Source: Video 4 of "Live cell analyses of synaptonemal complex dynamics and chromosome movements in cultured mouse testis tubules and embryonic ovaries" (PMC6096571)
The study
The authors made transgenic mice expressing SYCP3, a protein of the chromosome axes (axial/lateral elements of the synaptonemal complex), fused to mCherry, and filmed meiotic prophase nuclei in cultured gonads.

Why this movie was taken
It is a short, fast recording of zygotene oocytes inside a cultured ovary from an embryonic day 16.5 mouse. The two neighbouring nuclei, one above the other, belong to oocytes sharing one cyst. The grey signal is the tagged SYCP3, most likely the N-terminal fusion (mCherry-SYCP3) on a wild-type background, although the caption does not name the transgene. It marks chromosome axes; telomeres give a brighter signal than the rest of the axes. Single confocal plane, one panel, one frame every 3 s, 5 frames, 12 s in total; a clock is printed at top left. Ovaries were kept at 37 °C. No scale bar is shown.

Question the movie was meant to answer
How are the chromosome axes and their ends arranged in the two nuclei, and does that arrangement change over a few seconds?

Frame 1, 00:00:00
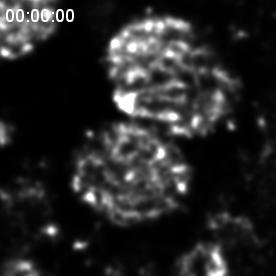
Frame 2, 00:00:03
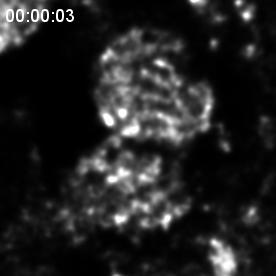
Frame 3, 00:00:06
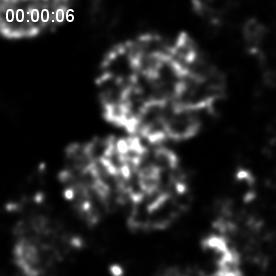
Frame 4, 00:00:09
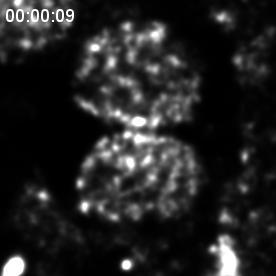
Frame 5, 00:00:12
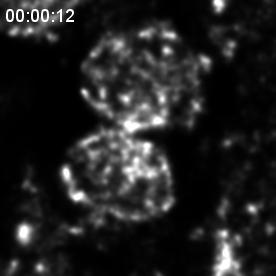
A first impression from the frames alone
The presumed telomere cluster seems anchored to the contact between the nuclei, while the nuclear profile shifts around it. Seen: in the first three frames the cluster lies obliquely to one flank of the upper nucleus, roughly 45-60 degrees off the pole directly facing the sister (eye estimate). In the last two frames it lies almost exactly at that pole. In the field the cluster moves rather little, and the main change is that the upper nuclear profile shifts sideways over it by a fraction of a diameter. The notes say the cluster stays on the same side but not that its position on the nuclear outline changes. Inference: the clustered telomeres may be held by something fixed to the cell-cell interface, such as a centrosome or microtubule array near an intercellular bridge, while the nucleus slides or rolls against that anchor. Alternative: successive optical sections through a broad cluster and a tilted pair of nuclei would give the same drift.

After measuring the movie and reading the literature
Telomere cluster near the oocyte contact: anchoring unproven
In one pair of sister mouse oocytes, a bright patch of presumed chromosome ends comes to face the sister nucleus within 12 seconds, but five single-plane images cannot show whether it is anchored at the contact, and the paper already reports that such clusters face each other.

The test that the anchoring claim needs, following the nuclear interior under the patch, cannot be done here: after 3 s a nucleus matches itself barely better than it matches its neighbour. No centrosome, bridge or microtubule marker was imaged. The mechanism is untested.

What is seen is one bright SYCP3 patch, presumably clustered telomeres, in one upper oocyte nucleus over five frames. It lies 38, 11, 20, 1 and 2 degrees off the line to the sister nucleus, stable across twelve segmentations. So it does go from oblique to facing, by less than the 45-60 degrees quoted. The claim that it stays put while the nucleus shifts holds in one of four steps (frames 3 to 4, 9 against 22 pixels); net, both move about 23 pixels. The patch also changes form each frame, so its identity is assumed.

Other movies. With the sister's overlap removed, rim peaks favour the sister (median above 1.2) in four of seven nuclei: one of two in Video 1 (the other is 1.18), none of two in Video 2, three of three in Video 3, which is a stack and may include depth overlap. Contact alone therefore does not make the brightness, but overlap adds to it in every nucleus.

Only Video 1 allowed a test of patch against nucleus, and its two nuclei disagree. In one, a ridge stays within 9 degrees of the sister axis in frames 21-32 while the interior turns about 104 degrees and far-rim signal moves a similar amount. That favours holding at the contact. Yet the facing signal there fades to 1.08-1.11, and the ridge is only modestly stronger than elsewhere, so replacement of signal is as possible as retention. In the other nucleus the path wanders to 78 degrees away, much as the interior turns. A rigid anchor is not supported; loose accumulation at the contact remains open.

The source paper already states that bouquets in one syncytium always appear to face each other, calls this kissing, and suggests bridge microtubules. Figures 5a and S6 show it. It cites this movie for a bouquet at 6 s that dissolves at once. The zebrafish centrosome at the telomere cluster coincides with the cytoplasmic bridge, and in mouse spermatocytes the MTOC keeps its place during rotation.

My reading: a known facing bouquet, remodelling and shifting through one optical plane (about 0.60). Left as new are a few measurements and one weak episode in Video 1. Fast 3D imaging with centrosome and bridge markers would decide.

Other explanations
1. Telomeres held, tightly or loosely, at the interface while the nucleus moves (the reader's idea), 0.25.
For: step 3-4. Video 1 lower-right nucleus, frames 21-32: the ridge stays within -9..9° of the sister axis while the interior turns by -104° in the contact frame, and the far-rim path moves about -111°. Signal builds up again at the contact later. Zebrafish centrosome-bridge coincidence; MTOC stable during rotation in mouse spermatocytes.
Against: the facing ratio in that nucleus falls to 1.08-1.11 in frames 26-40, the ridge score is only modestly above the far rim (2.43 against 2.08-2.11) and paths from other starts merge into it, so old signal may be replaced by new. In the other nucleus the path wanders to -78° while the interior turns -71° (also). So not a rigid anchor.

2. Cluster fixed in the nuclear frame and carried round, 0.10.
For: that second nucleus; in the lower-right nucleus, contact and far rim both move at -3° per frame in frames 41-50.
Against: the 21-32 episode; no rotation measurable in Video 4.

3. Optical overlap or edge brightness, 0.05 as the whole cause.
For: a mean-rim measure scored Video 2 at 1.55 and 1.43; removing overlap lowers every nucleus.
Against: enrichment remains in 4 of 7 nuclei and is near absent in Video 2.

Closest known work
Nearest: PMC6096571 (the source, opened): same cells, facing bouquets, bridge microtubules suggested. Left as new: only the angle and displacement numbers, and the weak Video 1 episode.
PMC4704784 (Elkouby 2016, opened in passages): zebrafish centrosome faces the telomere cluster and coincides with the cytoplasmic bridge. Same bridge-linked polarity; differs in species, and no nucleus moving over its cluster in the passages read.
PMC4263375 (opened in passages): mouse spermatocytes; bouquet telomeres constrained near the MTOC with rotation largely suppressed, MTOC stable during rotation at other stages. Differs: male cells, no sister contact.
PMC13596425 (NEMP1 preprint, opened in passages): live LINC-dependent movements in fetal mouse meiocytes; orientation to the sister not seen.
PMC12978699 (mouse fusome, opened in passages): cyst polarity with centrosomes and microtubules; bouquet orientation not seen.

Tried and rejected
Texture registration in Video 4: not usable; the best pair, upper 3-4, is 0.48 against 0.39. Mean rim brightness: scores the geometry control high; replaced by sector peaks. Watershed on Video 3: crashed and left empty sectors; replaced by tracked circles, then repeated on Videos 1-3 with overlap removed. Video 3 is a stack, so depth overlap is not excluded, and the circles only approximate the outlines. Even in Video 2, before removal, the brightest sector faces the sister in 23 and 19 of 60 frames, and the upper nucleus reaches 1.32 in the last third: a weak late signal is possible. Sector velocities in Video 1 often disagree between lags or sit at shuffled level. Interior rotations are noisy (correlation 0.44-0.50, unrelated frames 0.17-0.28).

